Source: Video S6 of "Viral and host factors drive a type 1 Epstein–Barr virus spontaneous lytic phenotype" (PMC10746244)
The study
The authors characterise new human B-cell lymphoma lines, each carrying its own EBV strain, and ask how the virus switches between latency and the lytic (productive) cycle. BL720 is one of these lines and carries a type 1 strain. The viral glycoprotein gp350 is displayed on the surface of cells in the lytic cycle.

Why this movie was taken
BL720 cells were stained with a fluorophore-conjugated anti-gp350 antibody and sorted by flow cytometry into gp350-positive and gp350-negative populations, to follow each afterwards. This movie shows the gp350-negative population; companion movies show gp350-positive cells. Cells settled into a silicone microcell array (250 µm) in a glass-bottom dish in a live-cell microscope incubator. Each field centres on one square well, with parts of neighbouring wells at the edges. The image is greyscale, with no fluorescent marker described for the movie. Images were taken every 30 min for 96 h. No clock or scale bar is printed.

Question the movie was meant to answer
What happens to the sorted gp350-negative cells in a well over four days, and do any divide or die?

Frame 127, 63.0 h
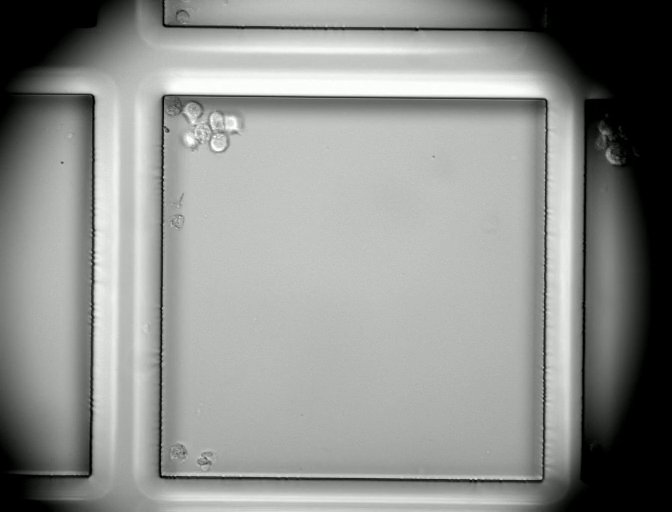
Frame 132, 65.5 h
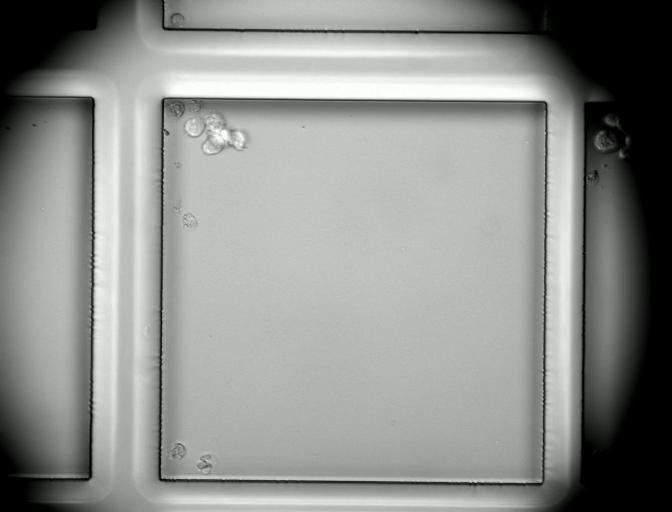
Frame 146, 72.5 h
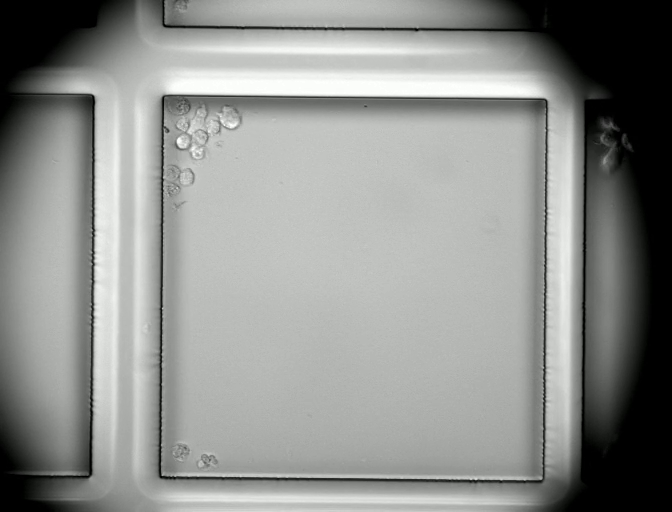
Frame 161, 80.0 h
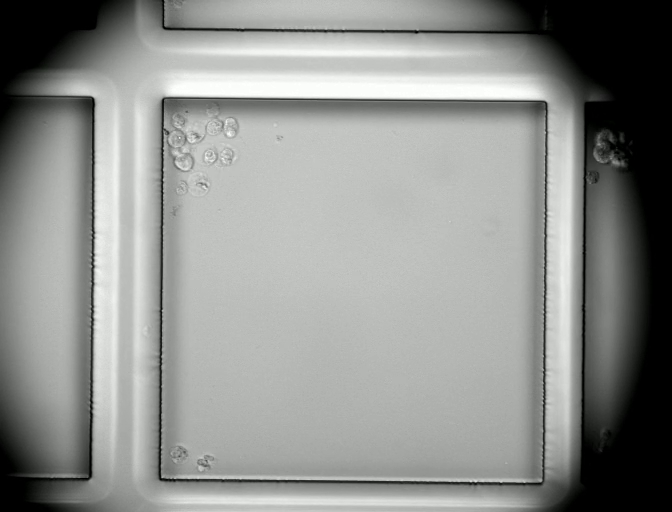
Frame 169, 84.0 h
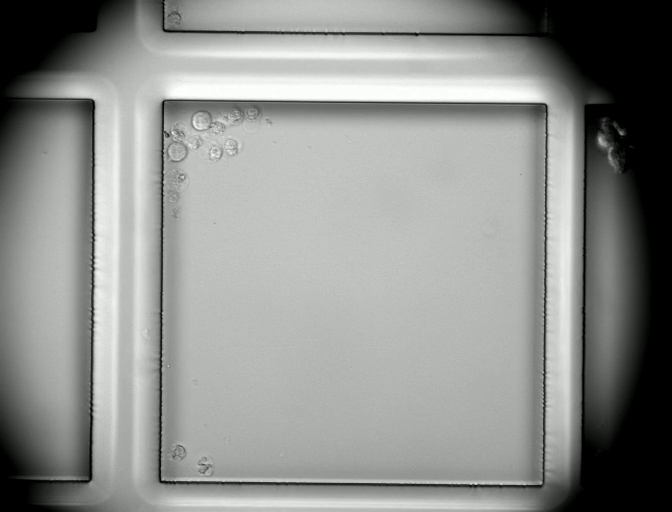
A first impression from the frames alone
Sister cells fail together, after a delay specific to each pair. Seen: both members of the wall pair born at 69-69.5 h fail near 73 h, about 4 h after birth. Both members of the pair born at 73-73.5 h survive that wave, become granular around 79-80 h and have failed by about 82 h, some 8 h after birth. Inference: if deaths came from a well-wide insult, all cells should fail by clock time whatever their age. Agreement within pairs and a difference between pairs point instead to an inherited state, such as maternal DNA damage, a mitotic error or viral reactivation already under way in the mother. Sisters also lie next to each other, so shared local conditions are a competing cause, and two pairs are few.

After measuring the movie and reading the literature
Two pairs of sister cells die nearly together
In one small well of EBV-carrying lymphoma cells, the two pairs of new sisters that could be followed each died within about an hour or so of each other, but only two of four pairs followed across three wells did so, unrelated neighbours died close to the first pair too, and linked sister death times are already well known in B cells.

Two of the tests this claim needs came out partly against it, and the rest could not be run. Non-sisters in the same corner also died together with sisters, and one sister pair in another well died 15 hours apart. The sister relations of four more daughters could not be resolved, and the movie carries no marker of virus, DNA damage or cell death.

The observation itself holds. In the upper-left corner of the gp350-negative well, one mother divides between 69.0 and 69.5 h and both daughters turn granular and blister by 73.0 h, about 3.5 h old. Another divides between 73.0 and 73.5 h; her daughters stay together, outlive that wave, and fail at about 81 and 82 h, some 8 h old. That is 2 of 2 resolved pairs in this well. Illumination, wall position and frame differences show nothing that could mimic death.

Two other mothers divided at about 70 and 71 h. Of their four daughters, one lysed at about 73.5 h and a second failed at about 74-75.5 h; the last two grew and failed near 90-92.5 h. So 2 of 4 non-sisters died close to the first pair, at a similar age, while others in the same corner survived. If these four are concordant, the well shows the tightest possible pairing (1 of 105 matchings); if not, it is unremarkable (P = 0.37). The two clean pairs alone give P of about 0.01, after the fact.

In the gp350-positive movies, 0 of 2 scorable pairs died within about an hour. In Video S1 the gap was about 3.5 h; in Video S4, with two cells side by side, about 15 h. Overall that is 2 of 4 pairs. These came from the other sort; no second gp350-negative movie is available.

The leading account is the familiar one, that siblings share an inherited state and tend to die at similar times. Shared surroundings and chance remain serious rivals, and the cause cannot be told from these images.

The source paper counts wells with any division against wells with death alone (Fig 4B); the supplement text adds nothing on daughters. Sibling death times are already known to correlate in filmed B-cell families, sibling fates agree in B cells on microgrids, and death times correlate in drug-treated leukaemia and colon cancer cells. What is left as new is only the setting: two pairs in one well of an EBV-positive Burkitt line.

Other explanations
1. Shared local conditions or contact in the corner (about 30%). For: sisters stay adjacent; cells of at least two lineages fail at 73-75.5 h. Against: D and two B/C cells survived that wave in the same corner; S4 sisters in contact died 15 h apart.
2. Coincidence plus selection of the two best-tracked pairs (about 20%). For: n = 2, only 2 of 4 pairs across wells within about 1 h, P 0.37 if B/C are discordant. Against: P about 0.01 for A and D alone (post hoc).
3. Death at a common age of about 3-5 h after mitosis, not pair-specific (about 4%). For: A and the early B/C deaths have similar ages. Against: D at about 8 h, B/C survivors at about 18-22 h.
4. Focus, illumination or tracking error for A and D (about 1%). Against; pairs visible as pairs in most frames.
Viral reactivation, DNA damage or mitotic error in the mother are possible forms of the leading explanation; none is tested.

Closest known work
Nearest: PMC9581048 (Cyton2; opened, passages): cites filmed lymphocyte families in which division and death times of siblings were highly correlated, and measures low within-family variation in time to death in CpG-stimulated B cells. Same: B-lineage sisters dying together, families differing. Differs: activated primary B cells, many clones.
PMC6139340 (opened, passages): B cells in microgrids, hundreds of sibling pairs, 68-78% taking the same fates; brightfield death scoring by granularity and swelling. Differs: primary stimulated cells.
PMC6303304 (opened, passages): leukaemia cells in micro-trenches, sister times to death strongly correlated after drug.
PMC6299096 (opened, passages): colon cancer under cisplatin, sister death-time correlation about 0.64 (93 pairs), not explained by proximity.
PMC3880260 and PMC11563402: title and opening only, B-cell lineages with fate prediction, and EBV reactivation by single-cell sequencing.
Left as new: only the setting, two pairs in one well of an EBV-positive Burkitt line without drug. My searches found no such report, which is a limited search.

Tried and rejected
Assigning B/C daughters to sister pairs over frames 143-152: not possible, cells touch and reshuffle. Tracing the mothers' own sisters over frames 82-135: not possible, overlapping out-of-plane cells. Right neighbour well for fates: vignetted, only live-looking material noted. Focus or illumination artefact: rejected. S2 lower pair (divided by frame 64): not scored to death. My first version called the interpretation partly supported and gave it 55%; lowered because two of its own refutation tests came out partly against it.

